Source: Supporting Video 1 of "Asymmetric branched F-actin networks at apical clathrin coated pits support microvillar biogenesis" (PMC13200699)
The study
The authors use live confocal and super-resolution microscopy, in intestinal tissue and cultured epithelial cells, to ask how and where microvilli (finger-like protrusions supported by actin bundles) form on the apical surface.

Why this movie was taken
To follow branched-actin markers and a microvillar marker together over time in living, differentiating LLC-PK1-CL4 (CL4, pig kidney proximal tubule) cells. No drug treatment is mentioned. Two cells are filmed: (1) P16B, an Arp2/3 complex component, with espin; (2) cortactin, a marker of branched actin, with espin. P16B and cortactin are EGFP/GFP fusions (green); espin, an actin bundler specific to microvilli, is mCherry-tagged (magenta). The colours are taken from the matching figure. The two cells appear to be shown one after the other, in caption order, so the clock may restart; this is inferred. Each frame is a maximum intensity projection of a spinning disk confocal stack. Clock in min:sec, 00:00 on the first frame and 30:00 on the last; frame interval not stated. Scale bar 5 µm.

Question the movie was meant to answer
Where and when do the green marker (P16B or cortactin) and espin signals appear on the apical surface, and how do they relate to each other over time?

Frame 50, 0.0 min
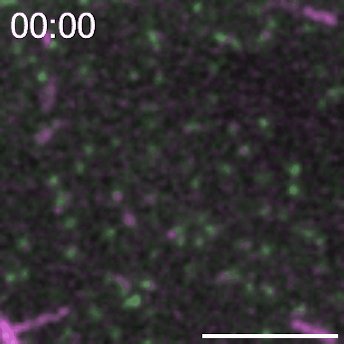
The apical surface of this differentiating CL4 kidney cell is still sparsely furnished with microvilli. Each mature microvillus is a membrane finger held up by a core of parallel actin filaments, barbed ends at the tip, which espin and other bundlers crosslink. The Arp2/3 complex makes a different architecture, nucleating new filaments as branches off existing ones; P16B, one of its subunits, therefore reports where the complex gathers, though not directly whether it is nucleating. The open question is whether branched networks seed the bundles, and the test is order: if they do, P16B should appear at a bare site first and espin should follow there.

At this starting point in the P16B cell, named on the opening title card, Arp2/3 sits in many scattered, near-diffraction-limited puncta, most with little or no espin. Espin marks a few bundles up to about 2 µm long near the field's edges, probably established microvilli or clusters leaning over, plus small spots in the interior that could be young cores or upright microvilli seen end-on. Several of these spots have P16B directly alongside, while the long bundles are largely free of it. Some puncta may instead be endocytic sites or vesicles, which also recruit Arp2/3, and the projection can overlay structures at different depths. One frame cannot show order.

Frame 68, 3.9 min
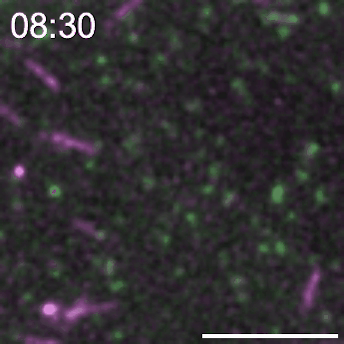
Espin-bundled cores are becoming more prominent, mainly along the left side of this patch, but the most informative one lies right of centre and is polarised. It gains espin at 02:30 with P16B at one end; the espin segment lengthens from about 0.5 to 1.4 µm by 05:00 and its centre shifts more than 1 µm by 05:30, away from the end where P16B sits. It then breaks up, with P16B prominent among the remnants at 06:30. A bundle growing or treadmilling away from a branched base would look like this, though tilting could contribute.

Near the left edge the order is the reverse of seeding. A compact spot already carries espin at the start and brightens in it at 02:00; P16B jumps there only at 02:30. Espin-rich structures then converge, lie side by side at 07:30, and leave a bundle about 2 µm long with weak P16B at one end. A shorter bundle below also ends in a P16B punctum, and one P16B ring encloses an espin dot, perhaps an upright core seen end-on.

Most P16B puncta gain no clear espin. The lower-right bundle pivots substantially. In earlier CL4 work, actin treadmilling moved microvilli across the surface, so tilting, drift and merging probably contribute here alongside any new growth.

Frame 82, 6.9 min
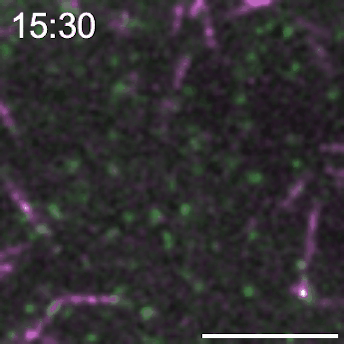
Espin cores are turning over and rearranging, and one site on the right now shows the order that seeding predicts. P16B dominates there from 08:30 to 10:00. Espin roughly doubles at 10:30, overlaps P16B, brightens to a peak at 13:00 and forms a short core about 1 µm long, with P16B gathered at its upper end. P16B peaks once more at that end at 14:00; the core then lies clear of it and carries little by 15:30. The site shifts by less than 0.5 µm between successive 30-second views, so it is probably one structure: Arp2/3 came first, and espin rose while Arp2/3 stayed at one end.

Elsewhere the order differs. The established lower-right bundle lengthens from about 1.7 to over 2.5 µm before P16B gathers at its lower end, where a bright espin spot also sits by 15:30, perhaps a second core or a remodelled base. The lower-left cluster unfolds into a bent chain, probably several microvilli end to end, with P16B at its bend and one end. The earlier left-side bundle and the shorter P16B-tipped one fade by 11:00, through disassembly, tilting or drift, so that local increase did not last.

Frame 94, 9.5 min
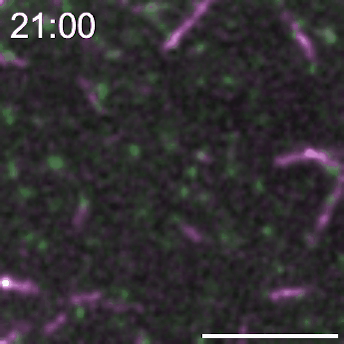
Arp2/3-marked sites now give the clearest candidates for new microvilli, with espin arriving where P16B already sat. Left of centre, a P16B punctum persists near one spot from 16:30 to 18:00, gains espin at 19:00, and becomes a short core by 20:00, with P16B at one end by 21:00. Near the centre, P16B puncta at 18:00 are followed by a combined spot at 19:00, then an espin rod about 1 µm long that has lost most P16B by 21:00. Branched filaments may supply mother filaments that espin then bundles; P16B localisation alone cannot prove that.

Outcomes vary: a P16B ring around espin at 16:30 loses clear espin by 17:30, and the earlier candidate on the right fades by 18:00, through disassembly or tilting.

The lower-right spot separates from the long bundle, sheds P16B, and extends or tips into a 1.3 µm rod, favouring a second core over a remodelled base.

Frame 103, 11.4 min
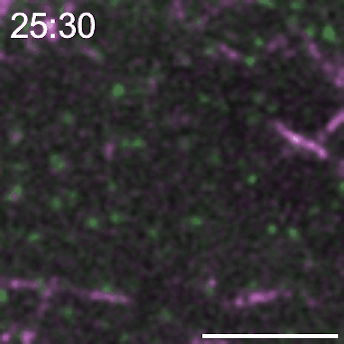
Both of the recent birth candidates are lost: the cores left of centre and near the centre dim by 22:30 and are no longer clear by 23:30, less than five minutes after espin arrived. Forming a bundle therefore did not secure a stable core here, although tilting or drift could hide one. In earlier CL4 work, lone new microvilli were often unstable and collapsed.

Arp2/3 also gathers on old bundles, with different outcomes. The upper bundle lengthens while P16B collects at its lower end, forming a ring-like spot at 23:30 and a short stretch at 24:00. Espin then thins along the shaft, and the bundle has gone by 25:30. The lower-left bundle also carries P16B at one end through much of 21:30–25:00, yet is intact at 25:30. P16B enrichment is thus neither specific to birth nor a reliable sign of collapse; it may mark remodelling, or membrane uptake.

On the right, the bent chain resolves into a fork of crossing cores, supporting several microvilli; one arm then fades, leaving a straight core about 2.2 µm long. The lower-right core persists, as does a small espin spot nearby; P16B lay close to that spot at 22:00–22:30, before espin became clear at 23:30, but dimmed in between, so order there is only suggestive.

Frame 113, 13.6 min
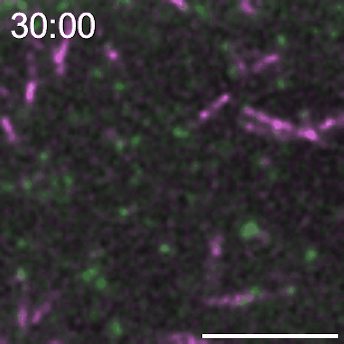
Arp2/3-marked sites give rise to short cores again, and one keeps the expected order. Near the left edge, P16B sits nearly alone at 25:00–25:30, overlaps espin from 26:00 and lies at one end of a short core at 27:30, where both are strongest. An espin arc follows by 28:00, with P16B at one end at 29:00, but the core is gone by 30:00. Near the centre, a P16B punctum at 25:00 dims before espin appears at the same place at 26:00, so order is only suggestive. P16B returns at 27:00; the core then lengthens to about 1.3 µm and moves roughly 1 µm, leaving P16B puncta behind its trailing end.

The established right-hand core suggests another route. P16B intensifies at two points within it, peaking at 28:00 and largely fading by 28:30, while a fainter espin strand emerges alongside, splayed at one end by 30:00. Branching from the existing bundle could build a daughter core, but a separating or overlapping neighbour would look similar.

The small lower-right espin spot extends into a rod meeting its neighbour, then dims. The lower-left bundle disappears, leaving P16B puncta nearby. As this 30-minute sequence ends, P16B still associates with both gain and loss.

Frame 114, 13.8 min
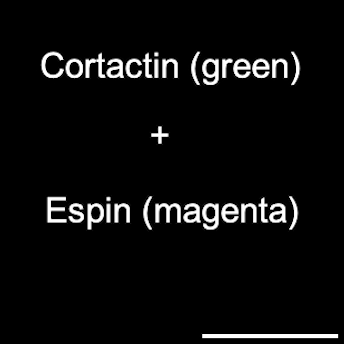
The P16B cell's record ends here, and no cell is shown in this frame: a title card announces cortactin with espin. The disappearance of the first cell's cores and puncta is a cut between sequences, not a biological event.

The change of marker asks a slightly different question. P16B reports where the Arp2/3 complex gathers, whether or not it has built a branch. Cortactin, from other work, binds both Arp2/3 and filamentous actin, bridges the activated complex to the daughter filament and slows the loss of branches (PMC11102864), so its enrichment is better evidence for a branched network already in place. If such networks seed microvilli, cortactin should also occupy a site before espin, perhaps with a shorter lead than P16B, then decline or stay at one end as the core extends. Cortactin also joins endocytic actin and binds dynamin, so puncta without espin will remain ambiguous. Any agreement would come from a different cell, not from the same sites.

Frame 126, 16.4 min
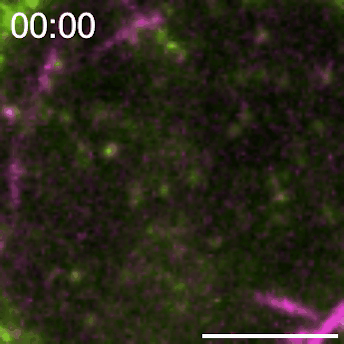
A second CL4 cell, now marked with cortactin, starts from much the same state as the first: an interior apical patch with few espin-bundled cores. The clock restarts at 00:00, as inferred. Espin fills bundles near the patch's edges, including a rod about 2.5 µm long beside a thicker, brighter bundle at lower right, probably several microvilli packed together. Their shafts show little cortactin, as expected if mature cores are parallel filaments without branches.

Cortactin instead forms small, mostly dim puncta across the interior, some overlapping weak espin. Left of centre, a bright cortactin punctum sits within a ring-like spot carrying both signals, a candidate early site or an endocytic structure. Cortactin also lies just beyond one end of the upper bundle and beside the left-hand one, echoing P16B's placement. Strong cortactin at the left corners is probably cortical actin at the cell margin or in a neighbour. The order of arrival remains to be seen.

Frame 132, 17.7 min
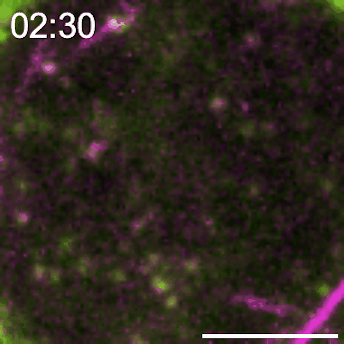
Cortactin at the candidate site left of centre hands over to espin within about 90 seconds, the clearest ordered sequence so far. Cortactin dominates there at 00:00, espin overlaps it at 00:30, both brighten as the spot elongates at 01:00, and espin prevails from 01:30, leaving a short, irregular core under 1 µm long by 02:30. This favours an early microvillar site over an endocytic one: probably a branched network supplies filaments that espin bundles, while branches are lost or diluted. Faint espin was already present at the start, so cortactin enrichment preceded espin's rise, not necessarily its first arrival.

Beside the upper-left bundle, a cortactin punctum follows a similar course, becoming an espin-rich spot distinct from the thinning bundle by 02:30, perhaps a daughter core or an upright neighbour. Not every site progresses: the punctum next to the first candidate fades without forming a clear core, and several lower puncta remain cortactin-rich. The lower-right shafts stay largely cortactin-free.

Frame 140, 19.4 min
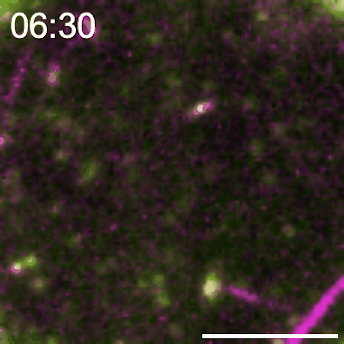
Cortactin now looks like a recurrent partner of young cores rather than a one-off starter, because sites that already carry espin gain it again. Beside the upper-left bundle, the espin-rich spot dims at 03:00, regains strong cortactin at 04:00–04:30, shows a forked espin shape at 05:00, then contracts to a compact espin spot with residual cortactin by 06:30. Right of centre, a small spot is espin-rich with little cortactin from 03:00 to 04:30; both markers then climb together to 06:30, leaving a core about 1 µm long with cortactin within it. Renewed branching may be adding filaments to cores that have not yet stabilised.

The core left of centre, the clearest ordered candidate so far, loses its shape by 03:00. Mixed puncta flicker nearby, but no core survives there, so handover to espin did not ensure persistence.

At lower left, cortactin is at most slightly ahead at 03:00, and both markers surge together at 04:30, espin the stronger, so order is unresolved. A large cortactin–espin spot appears between 06:00 and 06:30 at the end of the thinning lower-right rod, where remodelling, a new core or endocytosis are all possible.

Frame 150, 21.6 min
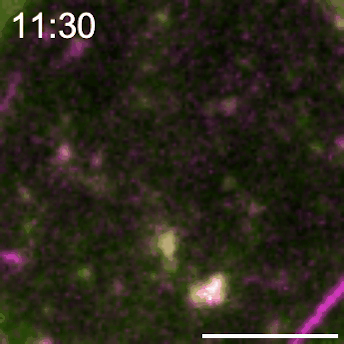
Cortactin precedes espin at one site on the left, while elsewhere both markers flare in short-lived patches. The left punctum is cortactin-dominated at 09:00–09:30, gains espin at 10:00 and is espin-rich by 11:00, as if a branched network had supplied filaments for bundling. Only about 1.5 µm away, a bright patch of both markers appears between 09:00 and 09:30, fades by 10:30 and has gone by 11:30 without leaving a core.

Two more patches occupy the lower interior. The spot at the end of the lower-right rod is bright until 08:00, nearly gone at 09:00, back in both markers at 09:30, faint again at 10:30, and by 11:30 about 1.3 µm across with intense espin and cortactin. The second follows a cortactin-rich spot at 10:00–11:00. Repeated branching could produce such pulses, but appearance within 30 seconds could also reflect a ruffle, endocytic actin or a neighbour moving in. The rod nearly disappears, so remodelling of its actin remains possible.

At lower left, both markers peak at 08:30; cortactin then falls to near background by 11:00 while espin holds, consolidating a short core. The core right of centre turns espin-rich by 08:00 and dims only at 11:30, more than eight minutes after espin became clear there.

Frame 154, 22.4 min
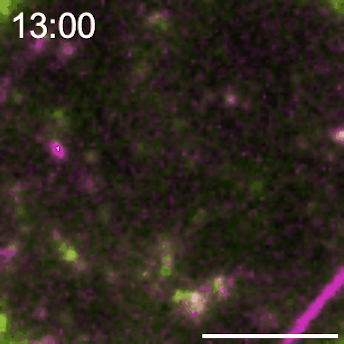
Branched actin in the lower interior is being rapidly remodelled rather than maturing into stable cores, while one site on the left does consolidate espin. The large cortactin–espin patch compacts by 12:00, loses most of its brightness by 12:30, and by 13:00 is a cortactin-rich lobe joined to a mixed spot, with a smaller mixed spot alongside. The second patch splits into two puncta, briefly brightens as a cortactin cap over an espin dot at 12:30, then weakens to a beaded streak. Repeated branching with incomplete bundling would explain this, though ruffling or endocytic actin still could.

On the left, the spot that was already espin-rich at 11:00 takes on cortactin again at 11:30–12:00 while its espin climbs. Cortactin then drops, and espin dominates at 12:30 and forms a compact core about 0.7 µm long at 13:00, with cortactin mainly in a separate punctum nearby. This is a second pulse of branching at a site that had already passed to espin, perhaps adding the filaments that consolidate it. At lower left, a cortactin punctum elongates and picks up weak espin, but stays cortactin-rich. The thick lower-right bundle remains largely cortactin-free.

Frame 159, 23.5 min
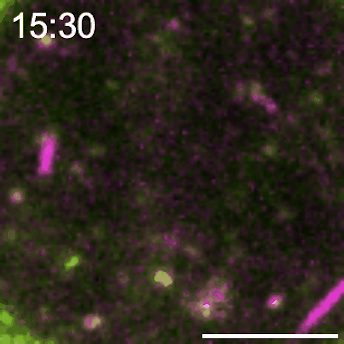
The left-hand core is maturing by elongation: espin extends it steadily from about 0.7 to 1.5 µm in 2.5 minutes, while a little cortactin sits at its upper end from about 14:30. It has outlasted its latest cortactin pulse by three minutes. Probably filaments lengthen by adding subunits at their barbed ends as espin crosslinks them, with branched actin confined to one end, perhaps the base. An upright core tilting over could also look longer in projection.

Near the thick lower-right bundle, a faint mixed streak at 14:00 condenses into a spot by 14:30, brightens in both markers at 15:00, then becomes an espin-rich, slightly elongated spot at 15:30, a new candidate handover. At upper right, the older core that had dimmed right of centre was reduced, not lost: a weak spot persists at its place, brightens mainly in espin from 13:00, and stretches into an irregular core with mixed puncta at its trailing end.

The large patch merges by 14:00, then loses cortactin and disperses, leaving diffuse espin and a small bright spot but no clear core. Abundant branched actin is evidently not sufficient. The cortactin-rich lower-left punctum fades, and one reappears there at 15:30 without clear espin.

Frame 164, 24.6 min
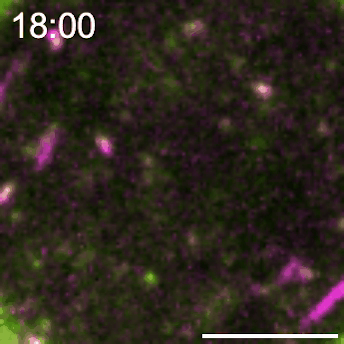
Young cores are now showing polarity: cortactin stays at one end while espin fills the rest. Beside the thick lower-right bundle, the 15:30 candidate elongates and travels over 1 µm, with espin leading and cortactin in its trailing end from 16:30. By 18:00 the espin wedge abuts another mixed spot, perhaps a neighbour or daughter core. Treadmilling would explain this if barbed ends lead and the branched network marks the base, though tilting could contribute.

Left of centre, a dim mixed spot brightens through 17:00–17:30 and becomes a short espin-rich core with cortactin at its upper end. Both markers are present when it first becomes clear, so espin does not demonstrably arrive second.

The upper-right core stretches into a thin espin tail, loses it by 17:30, and leaves a compact mixed spot that brightens at 18:00. Branched actin may persist at the base as the bundle collapses, perhaps allowing regrowth. The left-hand core dims without lengthening much further, and the large patch disperses after brief cortactin flares at its edge.

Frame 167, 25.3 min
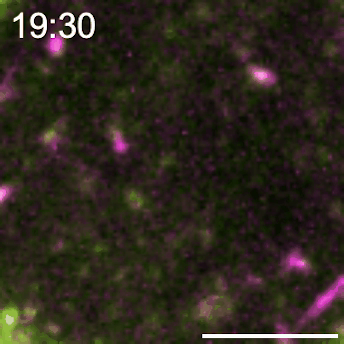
Cortactin stays with the end of a core both while it persists and while it collapses, which suggests that branched actin at the base outlives the bundle above it. The left-hand core breaks into two espin spots at 18:30 and dims. By 19:30 little espin remains, but cortactin has brightened at its upper end, either as a surviving base that could regrow or as actin recruited during disassembly.

At upper right, regrowth looks more likely: the compact mixed spot left after the espin tail was lost gains espin and becomes a core about 1 µm long by 19:30. The core left of centre keeps its polarity while drifting about 0.6 µm, partly sideways, so simple treadmilling along its axis is not the whole explanation.

Beside the thick bundle, the espin wedge and its mixed neighbour merge into one espin-rich structure. A cortactin-rich punctum in the lower interior picks up weak espin at 18:30, then disappears without forming a core, as an abortive or endocytic site might.

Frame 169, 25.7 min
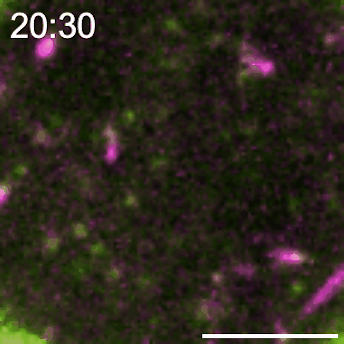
Polarity is holding in the young cores that persist, with espin filling one end and cortactin staying at the other. The core left of centre lengthens from about 1 to 1.3 µm by 20:30. Its brightest espin leads away from a dimmer mixed end, consistent with a bundle growing from a branched base, though tilting could add projected length.

At upper right, the regrown core opens into a fan by 20:30: a bright espin tip with strands diverging toward a broader trailing end, cortactin along one edge. Several filament clusters from a branched base may be converging into one bundle, or neighbouring microvilli may be leaning together. Beside the thick bundle, the merged structure straightens into a rod with cortactin overlapping espin at one end.

The left-hand core has not regrown: its cortactin-rich remnant dims to a weak mixed spot, so a surviving base does not guarantee recovery. Several cortactin puncta stand out at lower left by 20:30 without clear espin, possible early sites or endocytic structures.

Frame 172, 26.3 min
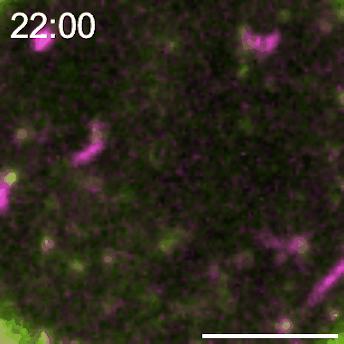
The core left of centre is growing as a polarised structure. Its espin-rich segment lengthens from about 0.7 to 1.3 µm while cortactin stays in the opposite, dimmer end. The espin segment also swings round, giving the core a pronounced bend where the two zones meet. A stiff espin bundle pivoting on a looser branched base would look like this, though two adjoining microvilli or tilting could too.

At upper right, the fan closes by 21:00, then becomes a crescent with several espin lobes and cortactin mainly at one end, while moving almost 1 µm. The lobes suggest several bundles in one cluster rather than convergence into a single core.

Beside the thick bundle, cortactin sharpens at the rod's end by 21:30 before espin fades, leaving a mixed spot with a faint, splayed shaft. This again shows cortactin outlasting much of the bundle, and its gain precedes the visible loss. At the left edge, cortactin flares at the end of an espin-rich bundle at 22:00, too recently to tell growth from remodelling.

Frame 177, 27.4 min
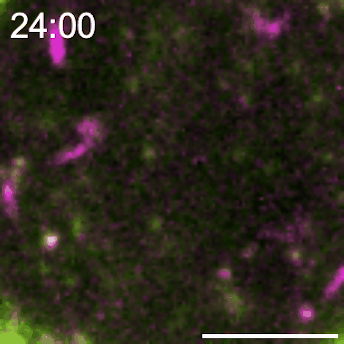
Espin is taking over former cortactin territory at several sites. In the core left of centre, the dim mixed end fills with espin from 22:30, so by 24:00 the espin-rich portion spans most of a bent structure over 2 µm long, with only weak cortactin beside its swollen upper end. Cortactin's zone there was therefore not a permanent base: branches were probably lost as filaments were bundled, though an adjoining second core remains possible.

Two small sites repeat the handover. In the lower interior, a cortactin-containing punctum brightens by 23:30 and is espin-rich at 24:00. Below the thick bundle, a mixed spot peaks in both markers at 22:30, keeps cortactin at 23:00, then becomes a compact espin spot. The lower-left punctum instead turns espin-rich at 23:00 but regains strong cortactin by 24:00, suggesting renewed branching.

The left-edge bundle outlasts its cortactin flare, which spreads into a weak mixed tail, so enrichment there did not herald immediate collapse. The splayed rod nevertheless fades to diffuse espin strands.

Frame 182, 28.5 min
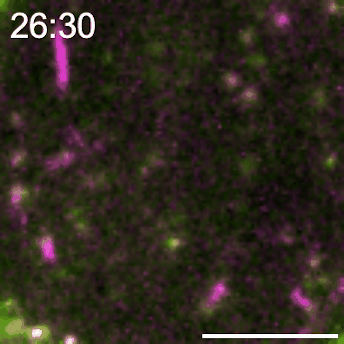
Three small cortactin-associated sites are now maturing into short cores. The lower-left punctum keeps cortactin until 25:00, turns espin-rich at 25:30, and is a core about 1 µm long by 26:30 with weak cortactin at its upper end, so its renewed branching was followed by bundling. The compact spots in the lower interior and below the thick bundle stretch to about 1 µm, each with cortactin at its lower end by 26:30. Espin-led elongation from a branched base would explain this, though tilting could contribute.

The bent core left of centre instead separates into two espin strands by 25:30 and fades to fragments by 26:30. That favours two adjoining cores, weakening the earlier reading that espin took over one core's branched base.

The left-edge bundle shrinks as cortactin flares again at 26:00, so enrichment there now accompanies loss. The upper-left bundle extends almost 1 µm into view without evident cortactin, by growth, sliding or tilting. Two mixed spots at upper right are too new to order.

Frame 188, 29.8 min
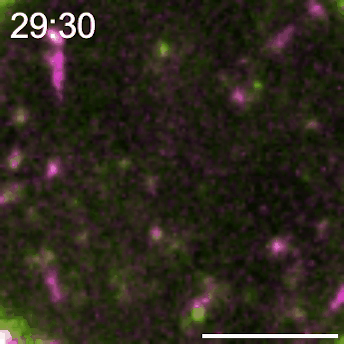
Espin builds up at two small cortactin-marked sites, joining cortactin rather than simply replacing it. In the central interior, a cortactin punctum at 26:30 spreads and reappears about 0.6 µm away; from 28:00 it can be followed as one cortactin-dominated spot, mixed by 29:00 and espin-rich at 29:30. Farther right, a cortactin-rich streak at 28:00 gains several-fold more espin in 90 seconds while its cortactin holds steady. Espin is probably bundling filaments within a network that is still branched.

The lower-left core shows clearer separation. Espin extends downward through 28:00, then the espin segment, still about 1.2 µm long, moves clear of a weak cortactin zone left behind at its upper end, as if a bundle were leaving its branched base. A brief cortactin spot at the opposite end at 29:00 complicates that reading.

Polarity is less clear in the lower-interior core: cortactin favours its upper end at 28:30 but forms a strong spot at the lower end by 29:30. The core below the thick bundle gains cortactin at 27:30 and disappears by 28:30. As in the P16B cell, branched-actin markers accompany emergence, remodelling and loss; the cortactin-first sites support seeding without proving it.

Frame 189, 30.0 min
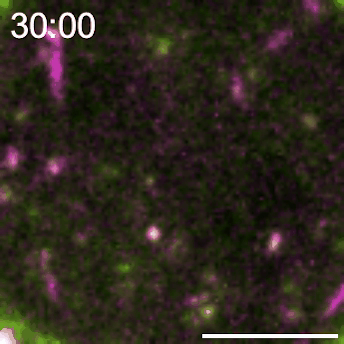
Branched actin increases at both of the newest espin-rich sites in the last 30 seconds, while espin rises or holds, so a one-way handover does not describe them. The central-interior spot brightens in both markers, with cortactin at its centre. The site farther right elongates to about 0.8 µm, with espin at its upper end and both markers at its lower end, probably an early polarised core, though tilting could look similar. At upper right, a compact espin spot lengthens to about 1 µm as the adjacent cortactin punctum fades.

The lower-interior core loses most of its espin, leaving a cortactin ring around an espin dot, either a remodelled base or an upright core. At lower left, weak espin now occupies much of the former cortactin zone, weakening the idea that the bundle was leaving its base.

As recording ends, cortactin fits a role in seeding and renewing young cores, but its enrichment neither guarantees survival nor proves that branching starts them.

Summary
Microvillar cores are parallel actin filaments crosslinked by espin, whereas Arp2/3 builds branched networks that cortactin stabilises (PMC11102864). In both CL4 cells, branched-actin markers flickered as small apical puncta while espin cores appeared, grew, moved and often vanished within minutes.

In the P16B cell, puncta preceded short espin cores at several sites (08:30–13:00, 16:00–21:00, 25:00–27:30), but the 16:00–21:00 cores were lost by 23:30. One core lengthened and moved away from a P16B-marked end (02:30–05:30).

In the cortactin cell, cortactin led espin at 00:00–02:30, 09:00–11:00 and 28:00–29:30; at the last, cortactin stayed as espin rose. Some young cores became polarised, with espin filling one end and cortactin the other (16:30–22:00). Cortactin also returned to espin-rich sites (06:00, 12:00, 24:00) and marked collapsing cores. Long bundle shafts mostly lacked it.

Probably, branched networks supply filaments that espin bundles, and renewed branching feeds or remodels unstable cores. Treadmilling, shown by photobleaching in CL4 microvilli carrying some espin variants (PMC3953818), may contribute to movement, as may tilting and merging. Tagged espin may itself favour growth, since expressed espin lengthens CL4 microvilli (PMC3953818).

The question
Largely yes for order, no for cause. Both markers appear as scattered apical puncta. Pooling sites where espin newly appeared (roughly 10–20 per cell), P16B was on average already several-fold above random positions about 1.5–2 minutes beforehand, cortactin mostly only in the last 0.5–1 minute. That lag fits Arp2/3 gathering before a stabilised branched network, but the comparison rests on one cell each. The best single sequences are 08:30–13:00 and 16:00–21:00 for P16B, and 00:00–02:30 and 09:00–11:00 for cortactin; the 20:30 frame shows the polarity.

Order is not universal: a left-edge spot in the P16B cell had espin first (00:00–02:30), some sites became clear with both markers, and most puncta gained no espin. Espin-free puncta were followed by nearby espin within three minutes only modestly more often than random positions (17 against 12% for P16B, 28 against 18% for cortactin). Projection, 30-second sampling and signal overlap limit certainty. Without perturbation, the movie supports branched actin seeding microvilli but cannot show it is required.

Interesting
1. Branched-actin markers also accompany loss. P16B collected on a bundle that vanished by 25:30, and cortactin outlasted espin at 18:00–19:30 and 21:30–22:00. Yet another bundle carried P16B at its end through much of 21:30–25:00 and survived, so enrichment does not predict collapse. A base might outlive its bundle, or actin might assist disassembly or endocytosis. Confidence is moderate for the association, low for its cause. Acute Arp2/3 inhibition during collapse, with a clathrin or dynamin marker, would help separate these.

2. Espin arrival did not guarantee survival, but some sites regrew. Several cores vanished within minutes, whereas one site in the cortactin cell, espin-rich from about 03:00, dimmed at 12:00, grew again, collapsed to a mixed spot by 17:30 and was an espin core once more by 19:30. Renewed branching, tip membrane linkage or neighbour adhesion may decide the outcome. Confidence is moderate, because tilting can hide cores. Volumetric imaging with EPS8 and a protocadherin such as CDHR2 could test this.

3. Large cortactin–espin patches appeared within 30 seconds (06:30, 09:30 and 11:30 in the second cell) and dispersed without clear cores. Excess branching may compete with bundling, or these may be ruffles. Confidence is low. Membrane labelling and local Rac activation could distinguish them.

